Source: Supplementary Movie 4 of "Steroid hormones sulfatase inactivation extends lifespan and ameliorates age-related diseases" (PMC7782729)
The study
The authors study sul-2, a C. elegans gene encoding a steroid hormone sulfatase, an enzyme that removes sulfate from steroid hormones. They use mutants, the steroid sulfatase inhibitor STX64 and added hormones to test its role in ageing and in models of protein aggregation disease.

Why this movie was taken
It is one example from a thrashing (swimming) assay. It shows one worm of the C. elegans Parkinson's model (in the paper, strain NL5901, human α-synuclein fused to YFP in muscle cells), treated with STX64, at day 10. The paper's STX64 assays on this strain use 1 µg/ml. A companion movie shows a vehicle-treated worm. In the assay, a worm is placed in a drop of M9 buffer, left 30 s to settle, and its bends are counted for 1 min; a bend is counted when the head crosses the long axis. Single greyscale view, no fluorescence shown. 248 frames; no clock or scale bar in the frames seen, and frame interval not stated.

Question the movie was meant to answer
How does an STX64-treated worm of this model move in liquid at this age?

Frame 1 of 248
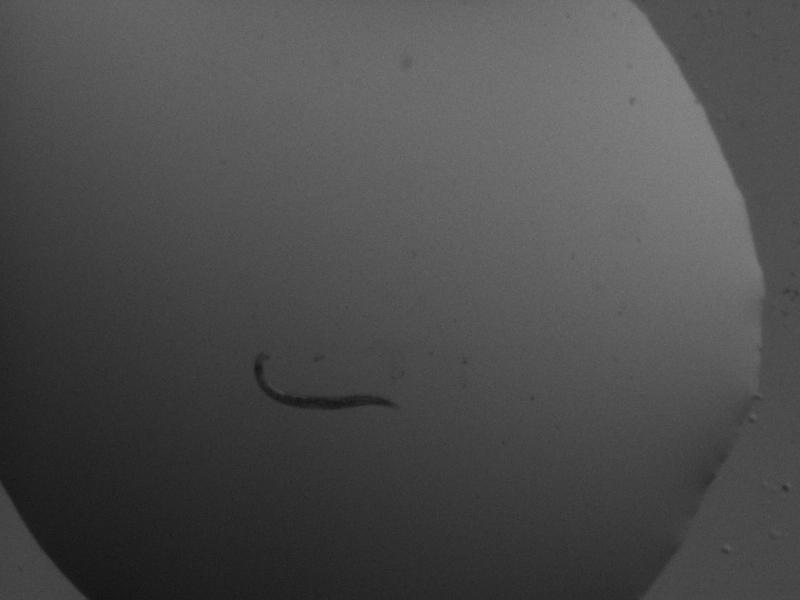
The worm is a C. elegans adult suspended in a drop of buffer, where it normally swims by throwing its body into alternating C-shaped bends. Rows of body-wall muscle run along its dorsal and ventral sides. Cholinergic motor neurons contract one side while GABAergic neurons relax the other, and the pressurised body and elastic cuticle turn that difference into a bend. In this strain the same muscles carry human α-synuclein–YFP, which is known to aggregate with age and is associated with slower thrashing; no fluorescence is shown here, so aggregates cannot be judged. STX64 should block the sulfatase SUL-2 and so leave more steroid hormone sulfated. The assay asks whether a day-10 worm under that treatment still drives rapid, regular bends, which tests neurons and muscle together.

At this moment the worm holds a deep bend at one end, while its middle and the rest of the body lie nearly straight with only a shallow counter-curve. The bent end is probably the head, because the opposite end tapers to a fine, tail-like point. Muscle on the inner side of the bend is therefore probably shortened, so bending remains possible at this age. One posture cannot distinguish an active stroke from a held curl, nor give a rate or a drug effect.

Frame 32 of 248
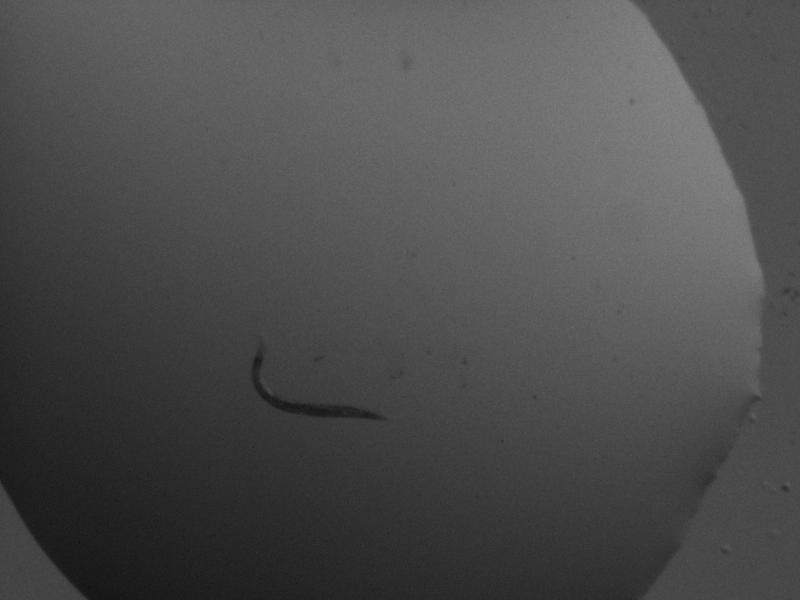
The worm is actively thrashing: its body-wall muscles throw the front of the body from a bend toward one side into a deep C toward the other and back, and it completes two such cycles, with the head changing sides near frames 5, 10, 25 and 28. A held curl could not do this, so both muscle sides still shorten, with dorsal and ventral motor neurons taking turns.

The rhythm is not yet even. Between about frames 10 and 24 the head stays bent to one side, loosens near 16, and tightens again by 20 before it crosses over. Muscle clearly contracts through this dwell, so it looks more like a delayed switch than weakness.

At each change of side the presumed head bends first while the midbody still holds the old curve, giving a brief S. This fits a wave travelling tailward, as in forward swimming, where stretch feedback in motor neurons is thought to pass the bend along. The front bends by about 50–125°, whereas the rear third bends by about 25° or less and is mostly swung by the rest, so most of the wave dies out past midbody.

Any α-synuclein burden has not abolished coordinated swimming at day 10. One worm cannot show an STX64 benefit.

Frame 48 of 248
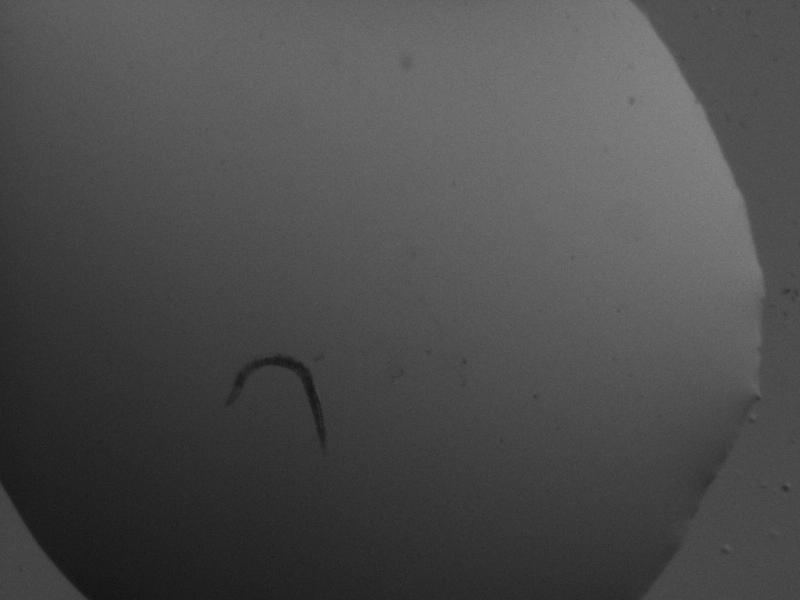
The worm settles into a steadier rhythm. Its muscles bend the body one way, then into a deep C the opposite way, and repeat the pair, returning to nearly the same C after about 11 frames; the head changes sides near frames 34, 40 and 46, with no dwell between. Without a frame interval, this gives no bends per minute.

The wave again runs tailward. As the deep C relaxes, the front straightens while the midbody is still bent, and then the head curls to the other side. This supports the head assignment and suggests that the head circuit starts each reversal and motor neurons pass it back.

The rear third stays almost straight and swings with the midbody, so its movement alone does not show strong local contraction. Weaker posterior muscle from ageing or α-synuclein is possible, as is normal damping of the wave. This worm alone cannot separate these or show an STX64 effect.

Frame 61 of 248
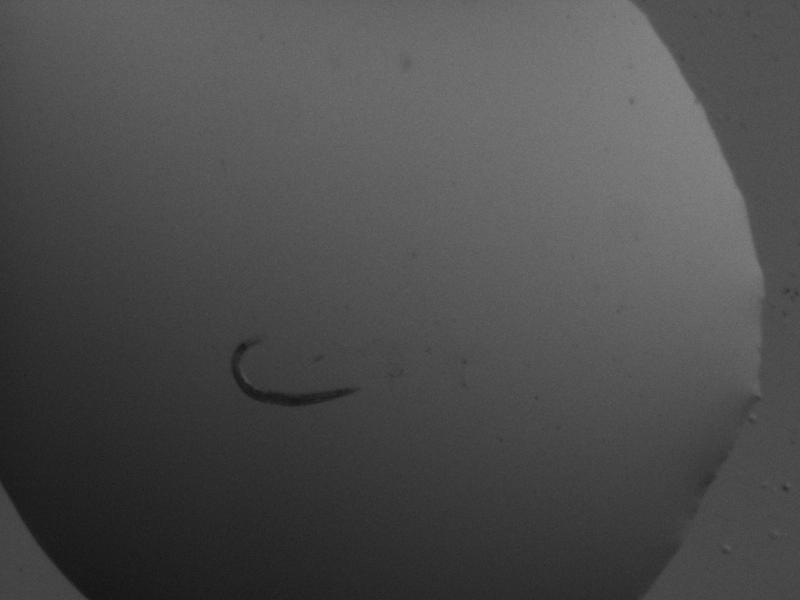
The worm breaks its rhythm. It makes one fast reversal, then stays bent to the new side instead of swinging back. The head unbends and curls across within about three frames while the midbody still holds the old bend, so the tailward wave is intact. The front half then forms a C, loosens slightly near frames 56–57, and tightens again by frame 60 without the head crossing over. At the pace of about 11 frames per cycle just seen, it should have been back near the opposite C by now. This repeats the earlier dwell of frames 10–24, on the same side and with the same loosening and retightening.

Muscle on the inner side evidently stays or becomes active again, so the fault is not simply a failure to contract. Probably the head circuit did not complete its switch to the opposing side; a spontaneous pause, ageing or fatigue could each explain this. In the scoring, the loosening and retightening would add no bend. By 60–61 the region behind midbody curves gently the same way, which may be weak local contraction or water drag.

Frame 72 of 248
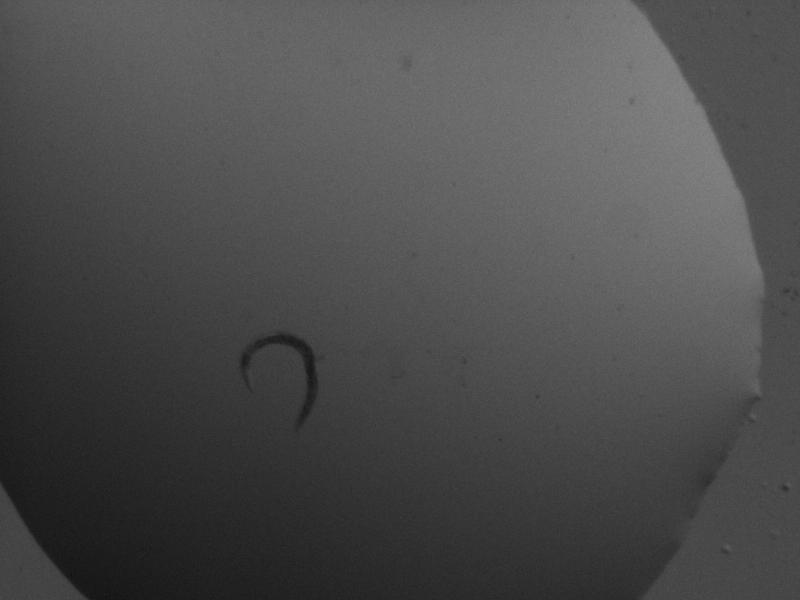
The worm completes the switch it had delayed, then dwells again, this time on the opposite side. Its head unbends and crosses over within about four frames, while the midbody briefly keeps the old curve. The bend then settles in the midbody and the posture barely changes from about frame 67 to 70, before the head curls further inward and tightens the hook.

So quick reversals now alternate with holds on both sides, which makes a fault confined to one muscle side less likely. The delay probably lies in when the head circuit switches, though a spontaneous change of gait, ageing or fatigue remain possible. The head crosses only once in these 11 frames, about half the earlier pace, and retightening adds no bend.

The rear begins to curve inward while the body is nearly still. Drag is therefore a weaker explanation, and some local contraction of posterior muscle is likely. Whether α-synuclein or STX64 affects the holds cannot be told here.

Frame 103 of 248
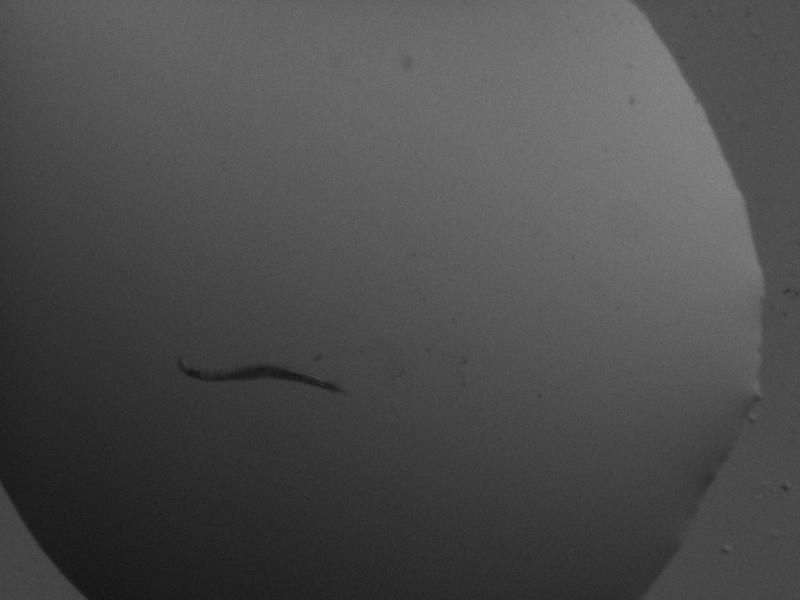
The worm leaves its hold and swings from side to side again, so the pause was reversible and neither exhaustion nor a lasting block of the head circuit. Its head crosses to the opposite side near frame 75, back near 82 and across again near 86, close to the earlier 11-frame cycle. It then dwells for about 11 frames: the head stays on one side, loosens near 91–92 and tightens into a deep hook by 95. Two quick crossings follow, near 98 and 102, with a full C to the other side between them.

The bends stay deep throughout, about 85–130° over the front third at the hooks near 83, 89 and 95. Muscle can therefore still contract strongly; what varies is when the head changes sides. The dwell again ends with a loosening and retightening, so the delay probably lies in the head circuit's switch.

As the head crosses at 97–98, the old bend is left behind as a shallow curve in the rear, only about 15°, so the tailward wave continues but is strongly damped past midbody. The worm drifts slightly headward, by a small fraction of its length.

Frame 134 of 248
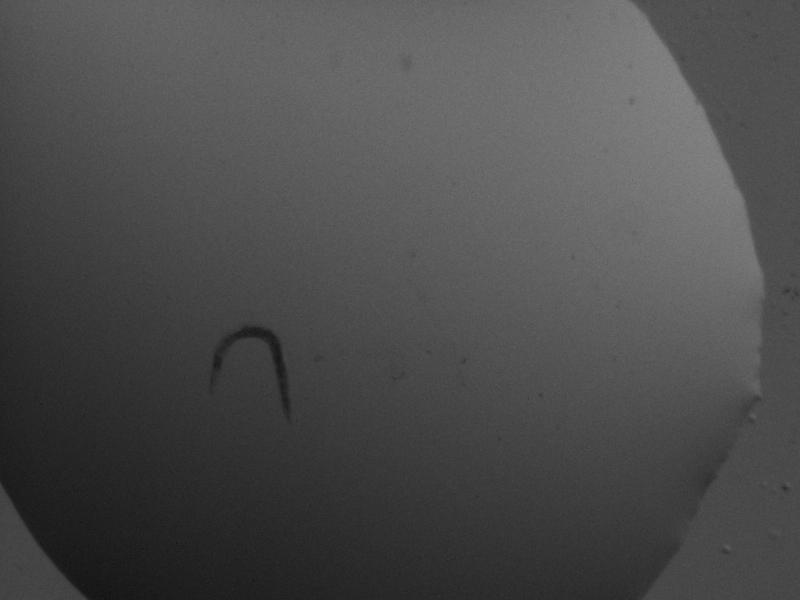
The worm falls back into long holds. Its head hooks deeply by frame 107–110, loosens by 113–115 as a shallow remnant of the curve passes into the rear, then bends again to the same side by 117. It crosses over only at 120–121, holds a C on the new side, tightens it into a hook by 129, and begins to unbend at 133–134 without crossing back. That is one crossing in 31 frames, against five or six at the early pace, and no rapid double crossing hides between them.

The crossing itself takes about three frames and both hooks are deep, more than 100° over the front third. Probably the head circuit switches late while muscle can still contract strongly. From 124 to 134 the main bend deepens near midbody and the rear stays nearly straight, as in almost every earlier stroke, so the tailward wave keeps fading at about the same place rather than stalling only here. Ageing, α-synuclein or a spontaneous change of gait could each contribute; this worm alone cannot show which, or what STX64 changes.

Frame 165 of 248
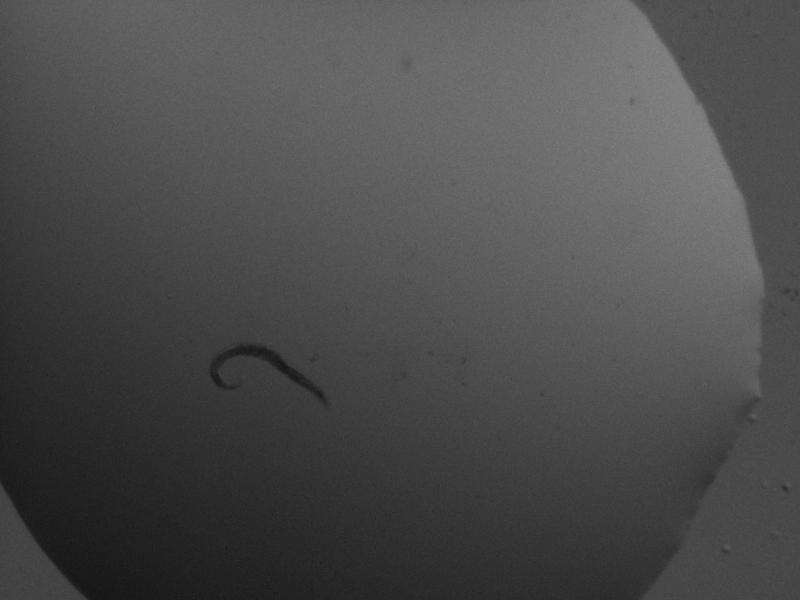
The worm briefly sends a bend the wrong way, from tail toward head. Its head first flicks across near frame 136 and back by 140, a small reversal that never passes midbody. Then, at 144, the rear third, straight until now, suddenly bends by about 40°, and it reaches about 60° by 147 while the head end is nearly straight. A shallower bend to the same side joins it behind the head by 147–152, making a broad C. The rear bend then creeps forward: its tailward edge moves from near the tail tip to well ahead of it by 158, as the tail starts to curve the opposite way, and the bend fades from midbody by about 163.

A bend that starts in the rear and moves headward is the pattern of reverse swimming, which other worms also show for short spells (PMC4102393). Backward movement is known to be driven by its own oscillators, the A-class motor neurons (PMC5780044), so these have probably taken over briefly; a mechanical disturbance of the tail is a weaker alternative. The episode also shows that posterior muscle can contract strongly, so its earlier straightness was not paralysis.

From 154 the head bends to the other side and winds into a tight hook by 165, probably the start of a return to head-led bending.

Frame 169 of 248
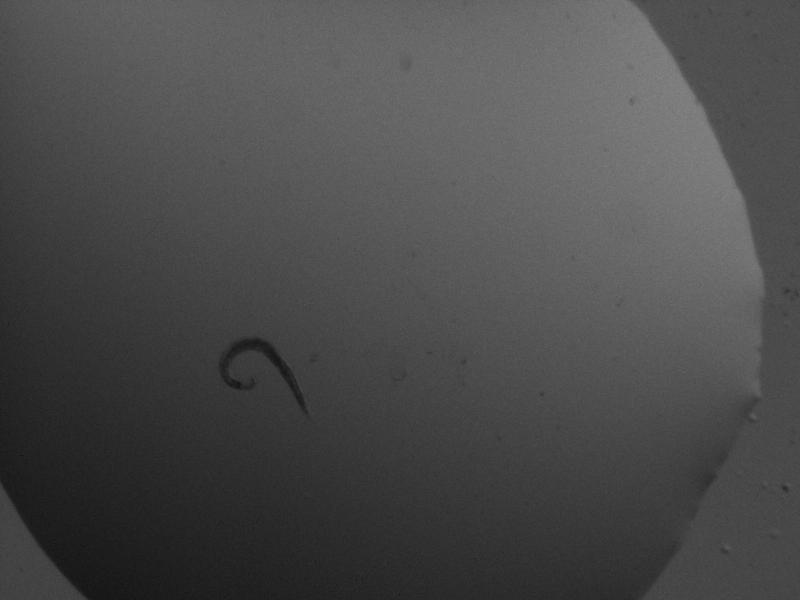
The worm deepens a single head bend to one side: muscle along the inner side shortens further from the hooked head into the midbody, while the rear third is carried round almost straight. The slight counter-curve at 165 disappears, and the finely tapered tail swings toward the hook, mostly by frame 167, with only a little further closing by 169. The head tip keeps curling inward, so contraction there is probably still active. Neither end crosses over, so no new bend would be counted, and the posture changes smoothly from frame to frame.

The bend spreads from head to midbody, so the worm has returned to a tailward wave after its short spell of backward-travelling bending. The hook is among the deepest in the movie, about 150–170° over the front third, which means anterior muscle on this side can still shorten strongly at day 10. Such a tight hook could be a turn that follows a reversal, as crawling worms often make, but one event cannot establish that.

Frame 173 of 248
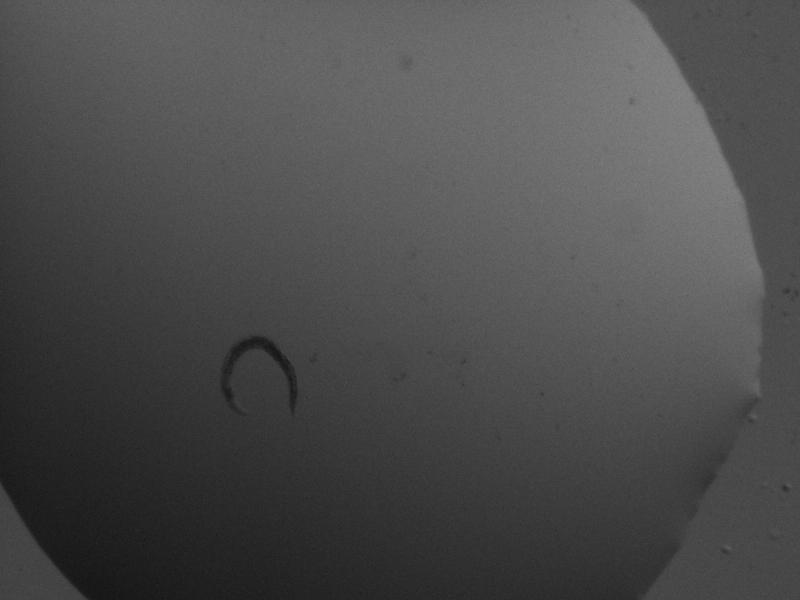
The worm relaxes its tight head hook and passes the bend along its body. The head changes little at first, then uncurls by frame 172, with the largest opening from 171 to 172, and the posture almost settles by 173. Meanwhile the tail, nearly straight before, curves inward, so the body becomes a broad C with its ends about a quarter of a body length apart. The tail curves in the direction it is moving, whereas drag should make it lag, so muscle there is probably shortening.

The bend therefore travels from head to tail and, unlike most earlier strokes, clearly bends the rear third, by about 40°. The paler tip ahead of a dark spot fits the clear pharynx in front of the granule-filled gut, which agrees with this end leading the wave.

The head has not crossed over, so no new bend would be counted. Whether it completes the reversal or holds again is still open.

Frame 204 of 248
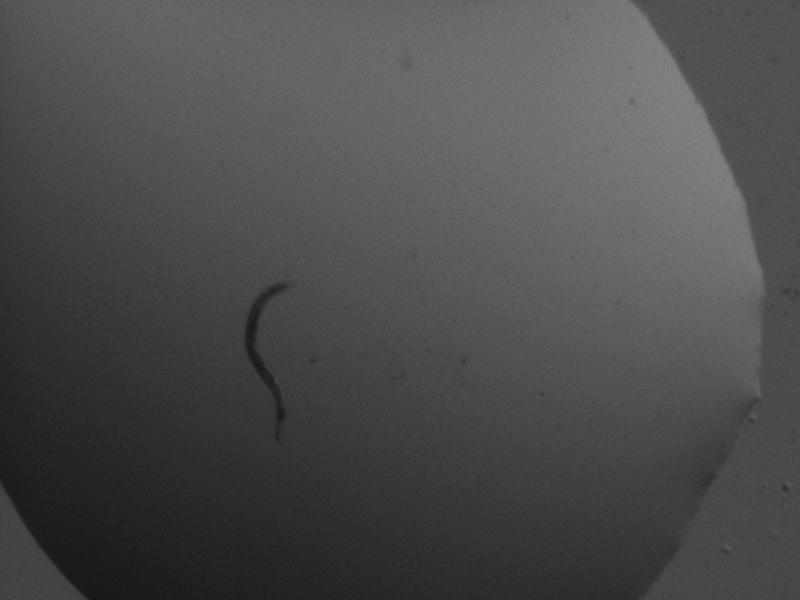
The worm curls almost into a ring, then settles into a lopsided rhythm. Its ends nearly meet at frame 177; the head opens to almost straight by 180–181 without crossing, and curls back to the same side by 184, so the hold continues. It finally crosses near 187, returns near 191, tightens a deep hook by 197–199, and crosses again near 202. That makes three crossings in 31 frames, and the two outward ones come 15 frames apart.

Each opposite stroke is short and weak, about 40–55° against 100–130° in the hook, and it reaches only about the front third of the body. The rear stays bent to the old side throughout, by about 35–70°, so the opposite wave never gets there. It is probably overridden by the head's quick return, though weak drive to the opposing muscle could look the same.

The rear third is now strongly bent where it was nearly straight in the early strokes, so posterior muscle on this side can shorten and hold. In other work curling in liquid rises with age (PMC4102393); whether α-synuclein or STX64 matters here cannot be told.

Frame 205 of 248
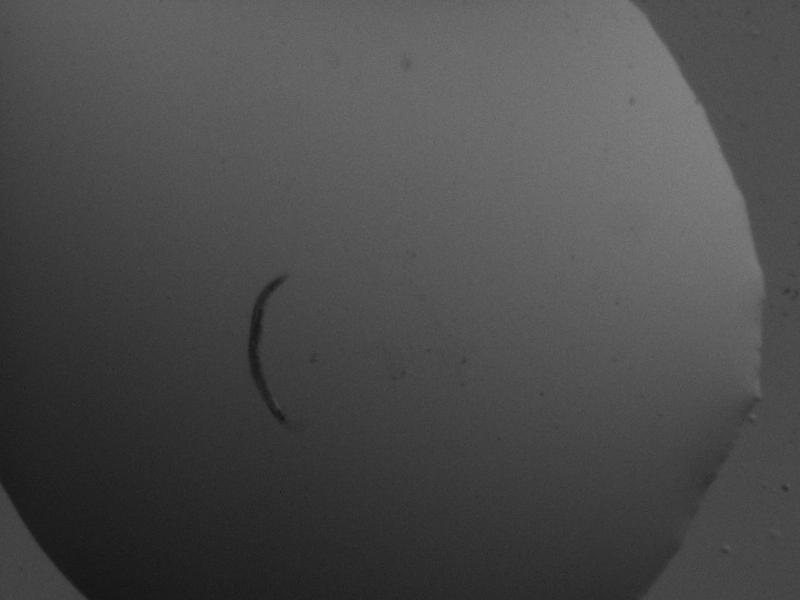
The worm abandons its opposite stroke within one frame and returns to a single broad C. The small opposite bend behind the head disappears as the head swings back toward the side the rest of the body already faces, so the front goes from about 30° one way to about 25° the other. Muscle on that side is therefore probably shortening near the head, although water drag may shape the light tip, which is blurred by its speed. The rear, still bent to the old side, begins to uncurl.

This stroke lasted only about three frames, like the one around 187–190, and it too ended before the bend passed the front third. The head made a real crossing and a real return, so a scorer counting head crossings would add two bends for a stroke the rest of the body never took up. The quick return probably comes from the head circuit, because the reversal starts at the head while the rear is still finishing the previous bend.

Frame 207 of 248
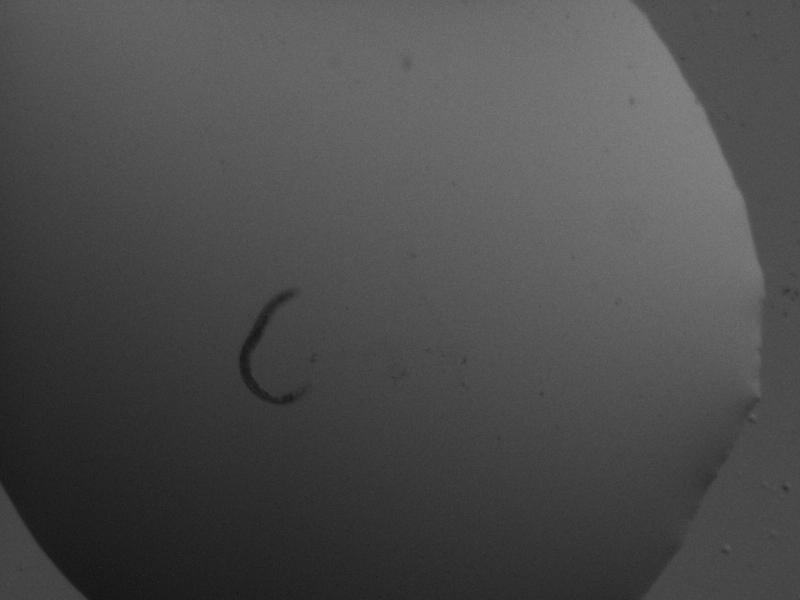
The worm drives a strong bend into the front half of its body. Muscle on the inner side there is probably shortening quickly, because the broad C tightens into a hook within two frames, from about 25° to nearly 90° over the front third, while the rear relaxes further. The pale head tip is drawn out nearly straight at 206 and curls inward only by 207, so water drag may delay it while contraction behind pulls it round.

The bend is to the same side as the hook at 197–199, so the head has cut short its reversal and bent again to the side it had just left. Muscle on this side can still contract fast and deeply, which makes a general loss of force an unlikely reason for the brief opposite strokes. Unequal drive to the two sides, or an early switch in the head circuit, would fit better. Nothing here reports an STX64 effect.

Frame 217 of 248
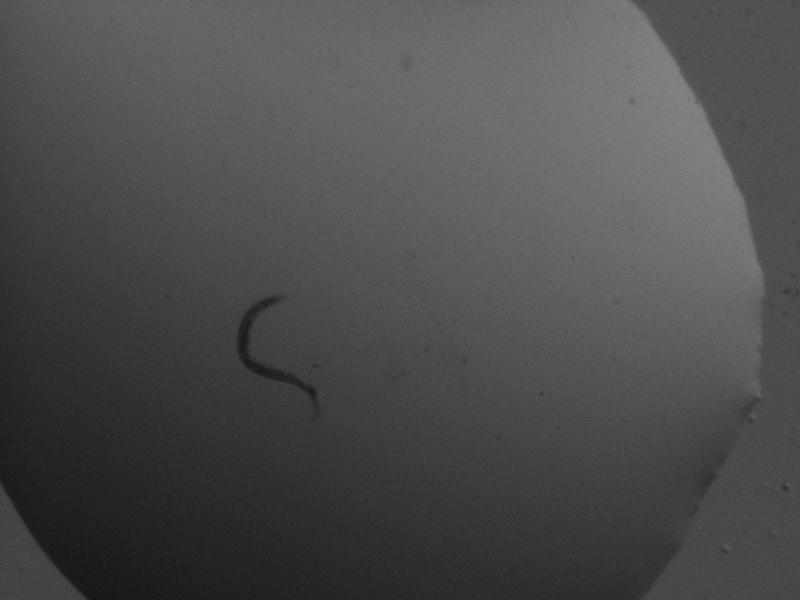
The worm tightens its hook and then reverses, with the head leading. Muscle on the inner side probably keeps shortening there until about frame 213, when the head hooks deeply inward. The hook then opens from 214 and curves to the opposite side by 216–217, leaving an S. The tip curves in the direction it is moving, whereas drag would make it lag, so muscle on the new side is probably contracting.

Meanwhile the rear, gently curved at 209–210, bends more strongly as the old bend passes into it, the tailward wave expected in forward swimming.

The head crosses near 216, 14 frames after its previous outward crossing near 202, which itself came 15 frames after the one near 187. The swing takes only about three frames, so most of each cycle is spent in the deep bend. The worm is therefore not simply pausing: it is repeating a regular cycle with a long stroke to one side and a short one to the other.

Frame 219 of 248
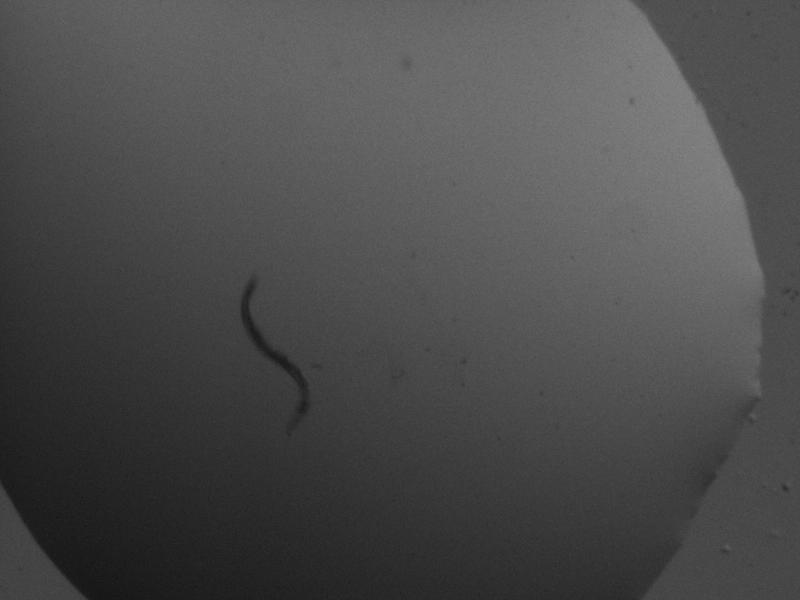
The worm carries its new reversal through: the opposite bend, confined near the head at 217, grows at 218 to about 85° and reaches toward midbody by 219, making a more even S. Muscle on the new inner side is probably being recruited progressively along the body as muscle on the old side relaxes, because the old C becomes shallower and retreats into the rear. The posture changes smoothly over these consecutive frames.

This opposite stroke is larger than the one that ended at 205, which never exceeded about 40°. Its spread from head toward midbody is what is expected if motor neurons pass the bend from segment to segment. The pale tip lies almost straight at 219, perhaps from drag or easing local contraction.

This is the crossing already counted near 216, so no bend is added. Whether the new bend reaches the rear, unlike those around 188 and 203, remains open.

